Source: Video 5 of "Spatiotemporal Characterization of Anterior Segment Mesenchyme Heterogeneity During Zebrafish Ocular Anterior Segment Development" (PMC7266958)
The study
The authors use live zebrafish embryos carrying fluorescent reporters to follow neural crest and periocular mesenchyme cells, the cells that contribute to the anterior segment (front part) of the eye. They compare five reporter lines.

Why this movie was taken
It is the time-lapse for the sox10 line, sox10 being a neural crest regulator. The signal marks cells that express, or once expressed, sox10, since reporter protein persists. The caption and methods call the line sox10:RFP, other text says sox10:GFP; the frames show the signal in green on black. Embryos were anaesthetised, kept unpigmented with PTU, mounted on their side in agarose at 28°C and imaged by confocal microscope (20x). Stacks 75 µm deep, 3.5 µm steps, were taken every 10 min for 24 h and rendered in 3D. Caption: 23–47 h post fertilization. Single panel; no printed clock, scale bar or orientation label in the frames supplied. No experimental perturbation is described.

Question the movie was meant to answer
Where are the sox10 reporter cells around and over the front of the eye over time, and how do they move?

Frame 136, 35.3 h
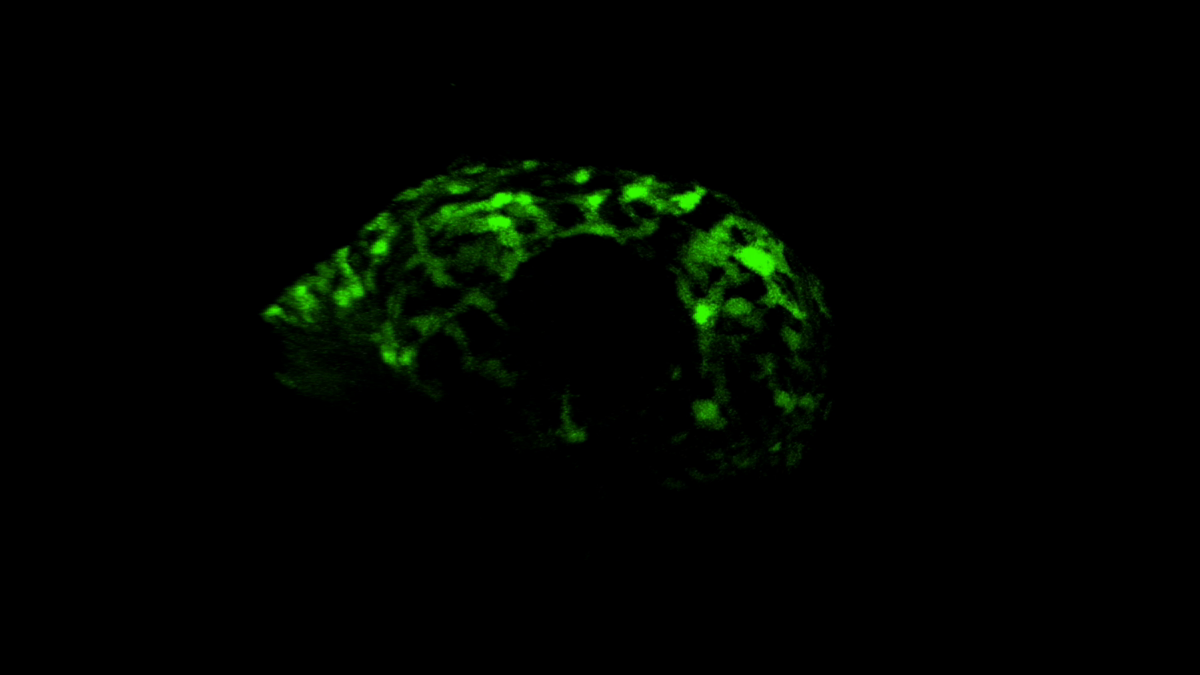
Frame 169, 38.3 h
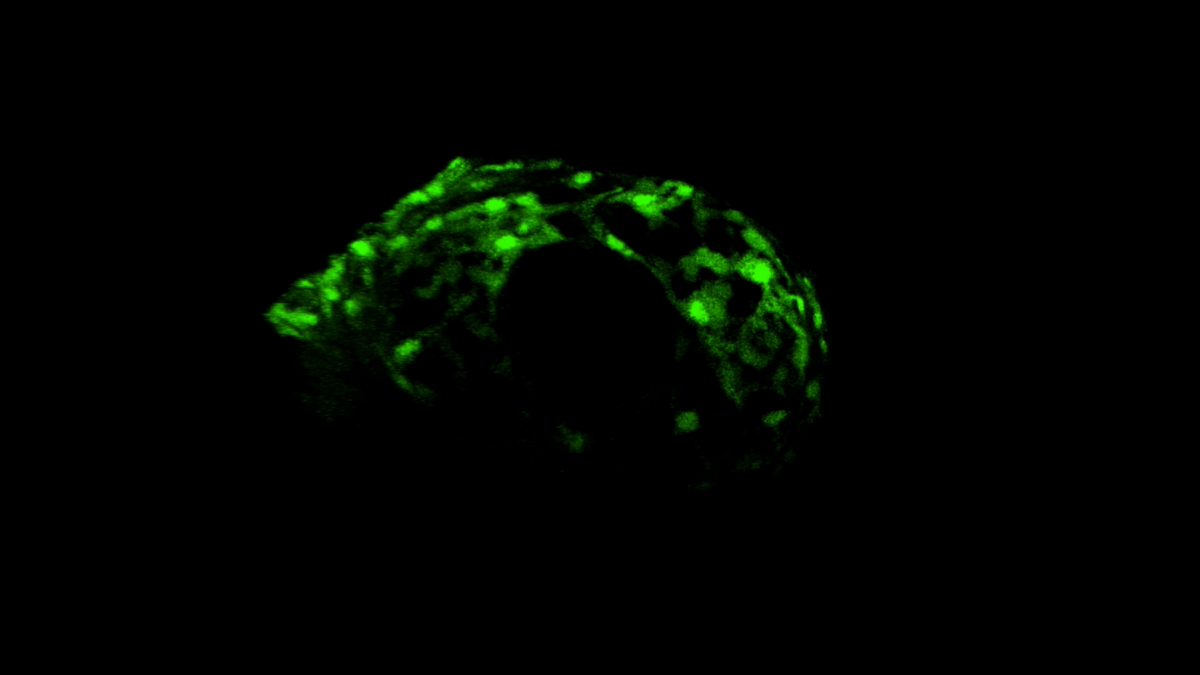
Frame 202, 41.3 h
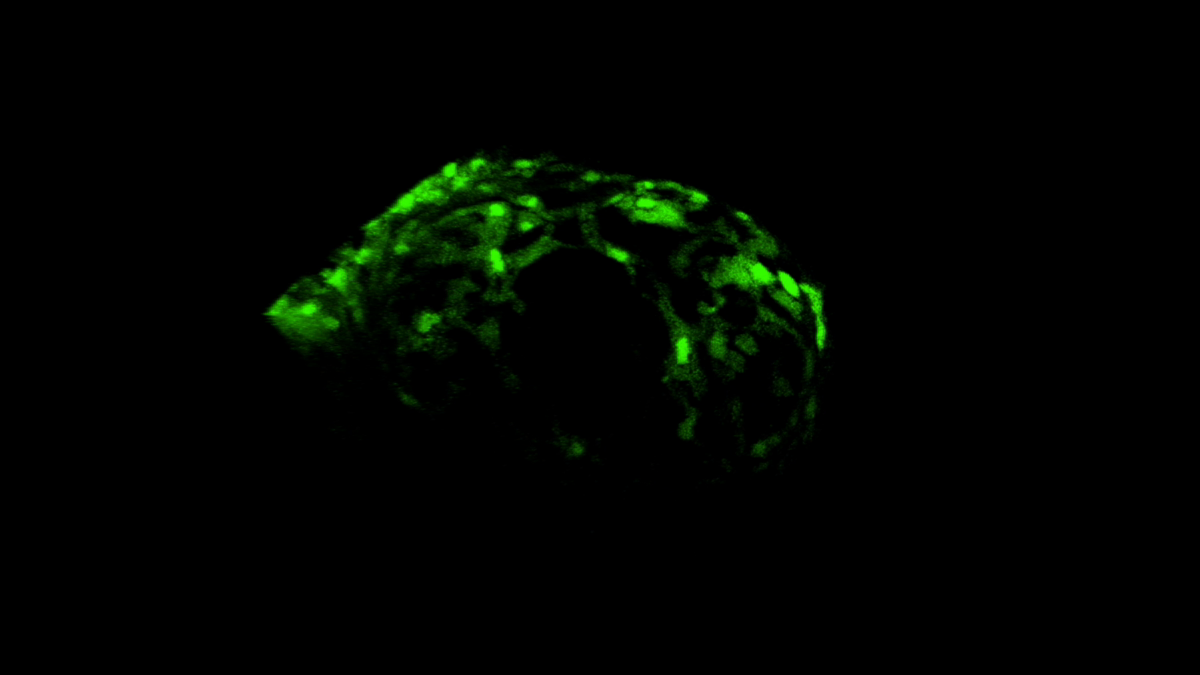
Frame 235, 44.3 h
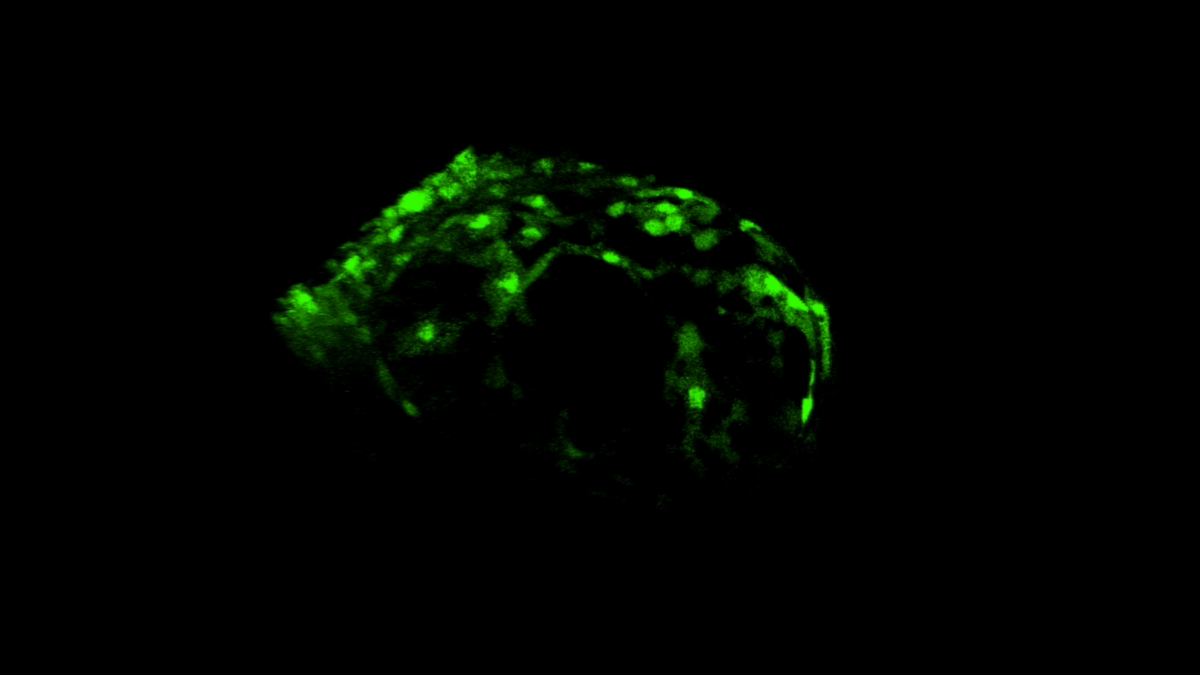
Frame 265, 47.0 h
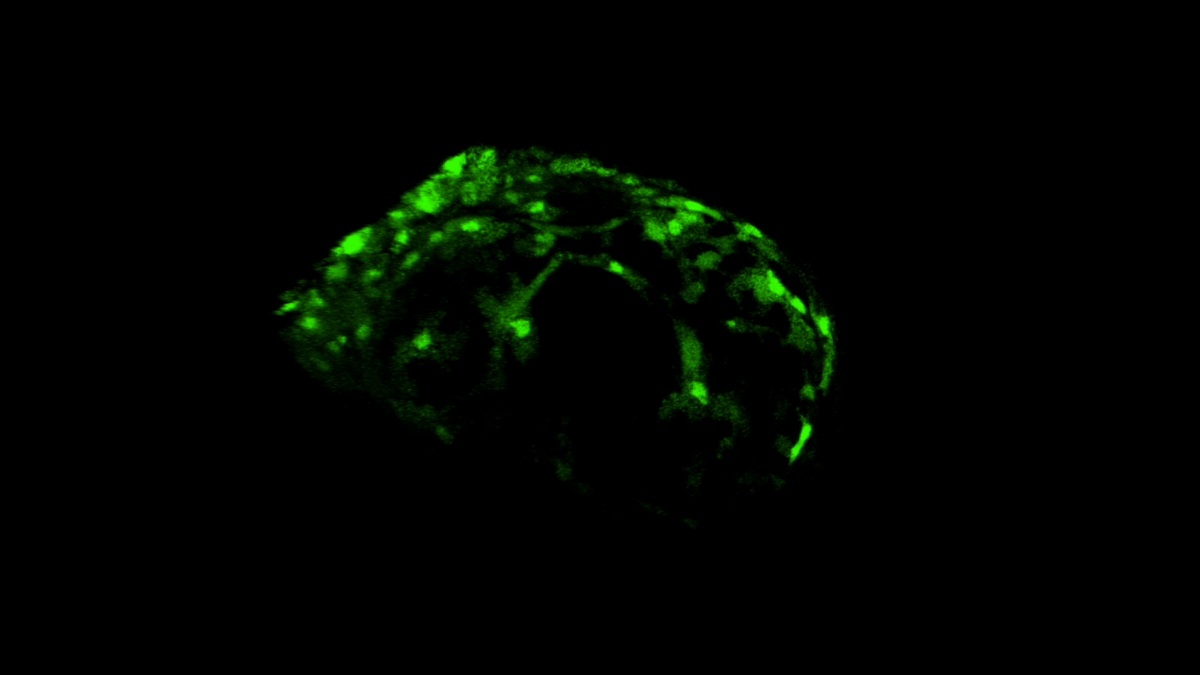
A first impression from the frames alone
One crest cell settles as a lone star with a broad dim skirt while labelled neighbours vanish around it. Frames: after pulling inward, this cell holds nearly the same place from about 39.5 to 47 h. It keeps a bright core and a wide, faint, irregular skirt. The dim mesh around it thins until it sits alone in a dark, roughly round territory, while border cells keep moving. Inference: it may have stopped migrating, flattened and claimed a domain by contact repulsion, as a corneal endothelial or stromal precursor or a pigment-cell precursor. Alternatively, its neighbours only lost reporter.

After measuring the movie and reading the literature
A still crest cell among dimming neighbours
In one live zebrafish embryo, one bright neural crest cell on the rear (temporal) half of the eye stays nearly still and spread out while the label around it thins; stained eyes of the same line and age still have many labelled cells there, so the dark space is probably not an empty territory.

Tests that could not be run come first: there is no second label, no z-stack and no second sox10 image movie, so the cell's identity, true reporter loss and repulsion are all untested. What follows is one cell in one embryo.

The cell is there. It lies beside the dense mass, on the temporal side of the eye, as Fig 4A shows in mirror image. It moves in from the margin around frames 163-175 and then ends 9 px from where it was at frame 183. Six cells compared over the same frames moved 19 to 74 px. It is the stillest of seven, though its jitter (6 px) is not far below that of four of them (9-11 px).

Its skirt is real signal. One isolated cell with a brighter core has a smaller halo, which argues against simple blur. The outline keeps changing, and small lumps come and go within it, so it may be one spread cell or several faint ones.

The vanishing neighbours are less striking than described. Label around the cell halves while its core stays steady, but label also fell around two of four other tracked cells. The great fade on this side came earlier, 138 to 12 by frame 169, and was deepest ventrally. The renderer cuts faint signal to zero.

Did the cell push neighbours away? Of 19 neighbour tracks, one moved more than 10 px away, three came closer and fifteen did neither. That is evidence against repulsion. Nor did I show fading in place: only three of the 19 ended near the detection limit, and most were lost by merging or jumping.

The best clue is in the paper. An antibody-stained sox10 eye at 48 hpf has many labelled cells across the face on both sides (Fig S3B), and sox10 number does not drop in fixed eyes, although the Fig 3A example looks sparser. pitx2 and foxc1b cells also occupy this half. So the dark space probably holds crest cells too dim to be drawn. The nearest study I opened says crest cells turn sox10 off on entering the eye, with protein lasting to about 48 hpf (PMC7323998). A cell that stays bright could be a pigment precursor, or simply one with more protein left.

The file holds 89 distinct volumes, each stored three times, so the stillness lasts 4.5 to 7.5 h. None of three other reporter movies shows a match. The finding is ordinary; the claimed territory is not supported.

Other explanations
1. Domain claimed by contact repulsion (about 4%). Test run: of the same 19 neighbour tracks, 1 moved more than 10 px away before it ended (48 to 59), 3 moved more than 10 px closer, 15 changed by 10 px or less. This goes against repulsion, though tracks are short and 2D. For: the lens-edge cell slides 74 px yet stays about 100-108 px away (positions); two small skirt-edge pieces moved outward, 22 to 30 and 21 to 33 px. The decisive test, ablation or a second label, cannot be run.
2. Pigment precursor that keeps sox10 (about 20% as identity, compatible with the best explanation). For: established knowledge that pigment lineages keep sox10; steady core. Against: no marker; protein persistence gives the same picture.
3. Corneal endothelial precursor (under 10%). Against: away from the lens, and PMC7323998 first sees these over the lens at 60-72 hpf.
4. Skirt is blur or several dim cells. Blur is disfavoured by only 1 comparison cell; overlapping dim cells are not excluded, since the outline changes and lumps at 17-33 px were linked as separate peaks.
5. Bleaching or depth loss. Probably adds to the early and ventral loss; cannot alone explain a steady core with a thinning surround.
6. Neighbours died: not tested.

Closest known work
PMC7323998 (opened): nearest. Same organ, stage and sox10-driven reporters; sox10 goes off on entry, protein lingers to about 48 hpf, only a few mesenchymal cells keep mRNA. Left as new: only that one bright cell stayed still for 28 volumes; no such cell is described in the passages read. PMC9589970 (opened): sox10:EGFP and foxd3:EGFP eyes at 24-60 hpf; no settled cell in passages read. PMC5536867 (abstract only): contact inhibition of locomotion in crest. PMC10079958 (abstract only): foxc1b:GFP anterior-segment cells from 48 hpf. PMC2265441 (abstract only): sox10 and pigment fates.

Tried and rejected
Frozen or spliced rendering: rejected, other cells move 19-74 px. Main fade inside the window: rejected. Neighbours driven outward: 1 of 19 tracks, not supported. Neighbours fading in place: only 3 of 19 ended near the detection limit, not shown. Low-threshold area of the skirt: useless, merges with the network. Match to a Movie S10 track: not achieved. One search on tiling: nothing relevant.

